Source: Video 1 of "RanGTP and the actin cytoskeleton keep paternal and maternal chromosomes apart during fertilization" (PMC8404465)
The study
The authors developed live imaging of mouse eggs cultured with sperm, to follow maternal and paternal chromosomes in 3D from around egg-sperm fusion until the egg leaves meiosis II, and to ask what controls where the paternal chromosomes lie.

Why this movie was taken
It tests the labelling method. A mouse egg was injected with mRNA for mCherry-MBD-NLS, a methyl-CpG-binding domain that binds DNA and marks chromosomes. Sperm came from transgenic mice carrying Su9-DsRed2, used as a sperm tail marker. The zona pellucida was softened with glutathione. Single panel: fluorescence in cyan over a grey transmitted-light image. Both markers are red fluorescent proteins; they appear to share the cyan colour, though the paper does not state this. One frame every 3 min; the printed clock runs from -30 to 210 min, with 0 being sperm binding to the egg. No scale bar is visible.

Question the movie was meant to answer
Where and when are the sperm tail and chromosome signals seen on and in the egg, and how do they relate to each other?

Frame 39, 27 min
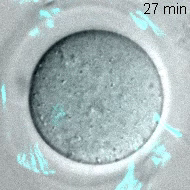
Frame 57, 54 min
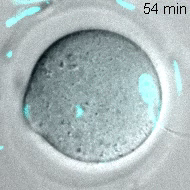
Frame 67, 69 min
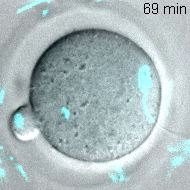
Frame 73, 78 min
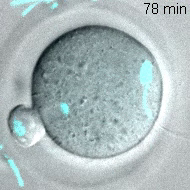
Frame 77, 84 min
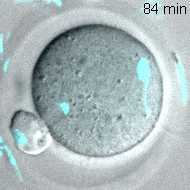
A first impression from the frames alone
Midpiece entry and a burst of paternal chromatin movement coincide with polar body furrowing. Seen: the attached midpiece stays outside for about 48 min, then most of it is inside between 51 and 57 min. By rough measurement on the contact sheets, the paternal chromatin moves about 25° along the cortex over the same 6 min (about 13 µm if the egg is 75 µm across), then hardly moves to 69 min. The opposite cortex bulges and furrows in this window, while the outer maternal chromatids turn only about 5°. Inference: a brief cytoplasmic or cortical flow tied to cytokinesis may drag the chromatin and reel in the midpiece behind it. Tail uptake would then be an event timed by the egg rather than slow engulfment. Known: fertilization-linked actomyosin contractions and cytoplasmic movements occur in mouse eggs. Coincidence in one egg does not show coupling.

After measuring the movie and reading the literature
Sperm midpiece slips inside as polar body furrows
In 1 of 1 egg where it could be followed from the side, the sperm midpiece that had projected for about 48 minutes slipped inside within one to two 3-minute frames, as the sperm chromosomes swept along the cortex and the polar body bulged on the far side; the one other tail-labelled egg did not show it, and no cause was tested.

Cause was not tested: this movie has no Ca2+ or actin signal and no cytokinesis block, and one egg (1 of 1) shows the event. Among the movies opened, the only other one with labelled tails (Video 4, two sperm) does not show it, and 0 of 4 clearly show a chromatin burst at polar body bulging.

When a mouse sperm fuses, its chromatin unpacks under the egg surface while the midpiece projects outside. The first reader noticed that the midpiece goes in, the paternal chromatin jumps along the cortex and the second polar body furrows together.

The observation holds. Each time point is stored twice, so there are eight real samples. The midpiece stays put to 48 min, has slipped slightly by 51 and has no signal outside at 54, while its unlabelled continuation stays at the same spot. The chromatin turns 21.7 degrees, about 10.7 um, between 51 and 57 min, then pauses. The outer maternal chromatids turn 5 degrees or less but take their largest outward step at 54-57 min.

The idea of a flow gains some support. Granule patterns lose correlation most at 51-54 min. At 54-57 min, in the 19 of 66 reliable windows, granules behind the sperm move about 5-8 px, against 2-4 px in most others. So the egg did not simply rotate. Most windows in these steps were unreliable, and some at 51-54 min point backwards.

The link to cytokinesis is weak. Bulging begins by 45-48 min, yet the midpiece is gone from outside before the largest chromatid step. Flow pulses of equal size recur at 75 and 126 min, after the polar body has formed. In Video 8 control the chromatin moves before bulging and slows during it; in Video 7 it moves much as the polar body does, suggesting egg rotation. In Video 4 the lower sperm creeps, and the upper one's jump is a mask change; that egg is polyspermic, a weak test. Video 2 is fastest as bulging starts, which favours a link, but this is also just after fusion.

Nor was the midpiece clearly pulled taut: at 54 min it looks looped. Three-minute sampling prevents a firm order.

The paper plots paternal chromosome movement and mentions flow; Fig. S1A, its figure of this egg, ends before the event. Actin-dependent zygote movements tied to Ca2+ and the fertilization cone are known. What is left is one abrupt midpiece slip coinciding with a movement of that kind. A sperm-linked pulse is the likeliest cause, by inference only.

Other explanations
1. Cytokinesis flow drives entry (about 15-20%). For: the largest outward chromatid step, 54-57 min, lies in the burst; in Video 2 the chromatin is fastest as bulging starts. Against: the midpiece has left the outside by 54 min, before that step; Video 8-DMSO chromatin moves before bulging and slows during it; Video 4 lower sperm creeps; similar pulses occur without cytokinesis. Since bulging began at 45-48 min, timing does not exclude an effect of early protrusion.
2. Coincidence of independent processes that both follow fusion (about 25%). For: one egg, one event; paper reports broad peripheral movement of paternal chromosomes. Against: granule movement changes in the same steps.
3. Whole-egg rotation. Rejected for the burst (<=5 deg); probably part of the 72-123 min drift and most of the Video 7 movement.
4. Decondensation shifting the centroid. Contributes at 36-48 min; not at 51-57 min, when head area is 384, 389, 356 px.
5. Focus, projection or overlay artefact (under 10%). An inside strand is added as the outside one goes, but one strand at 54 min could lie on the outer surface.

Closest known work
Nearest opened: PMC3334266 (passages). It reports Ca2+-coincident cytoplasmic movements in human oocytes and states, citing Ajduk 2011, that mouse zygote movements depend on actin and myosin light chain kinase and are influenced by sperm and fertilization cone. Same: pulsed granule movement linked to the sperm site. Left as new: the abrupt midpiece slip in 1 egg and its coincidence with such a movement. Ajduk 2011 itself could not be opened, so whether it shows tail uptake is unchecked.
PMC8404465 (source, opened): peripheral movement of paternal chromosomes; no midpiece uptake timing found.
PMC3179692 (opened): cap protrusion, unilateral then bilateral furrow, spindle rotation; no sperm tail in the passages read.
PMC7864974 (opened): male pronucleus moves inwards from the cone, streaming measured, but at pronuclear formation, later than here.
PMC2746308 and PMC8448345: abstracts only.
Work dedicated to mouse sperm tail incorporation was not found by the searches made here and may lie outside the open collection.

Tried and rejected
Whole-egg rotation, focus loss and decondensation as full explanations. Whole-annulus granule correlation recovers a synthetic 7-deg shift with added noise, but is weak (0.16) at 54-57 min, so local windows were used. Apparent backward movement of -11 to -12 px right of centre at 51-54 min passed the window filter in four overlapping windows but was not trusted, because correlation is near the unrelated level; if real it would be opposite to the chromatin. Inward -11/-13 px vectors at 48-51 were treated likewise. Video 4 upper sperm centroid jumps 12 px at frames 59-61, but its mask splits from the tail then, so it is neither counted as a burst nor excluded as one. In Video 7 a 14-deg step at 30-33 min of file time is followed by a partial return as the mask area changes. Automatic protrusion measure in Video 8 was unusable (1.4 before any polar body), so its bulge was timed by eye. Ajduk 2011 could not be read. Videos 3, 5, 6 and 9 were not opened; none is described as having a labelled tail.

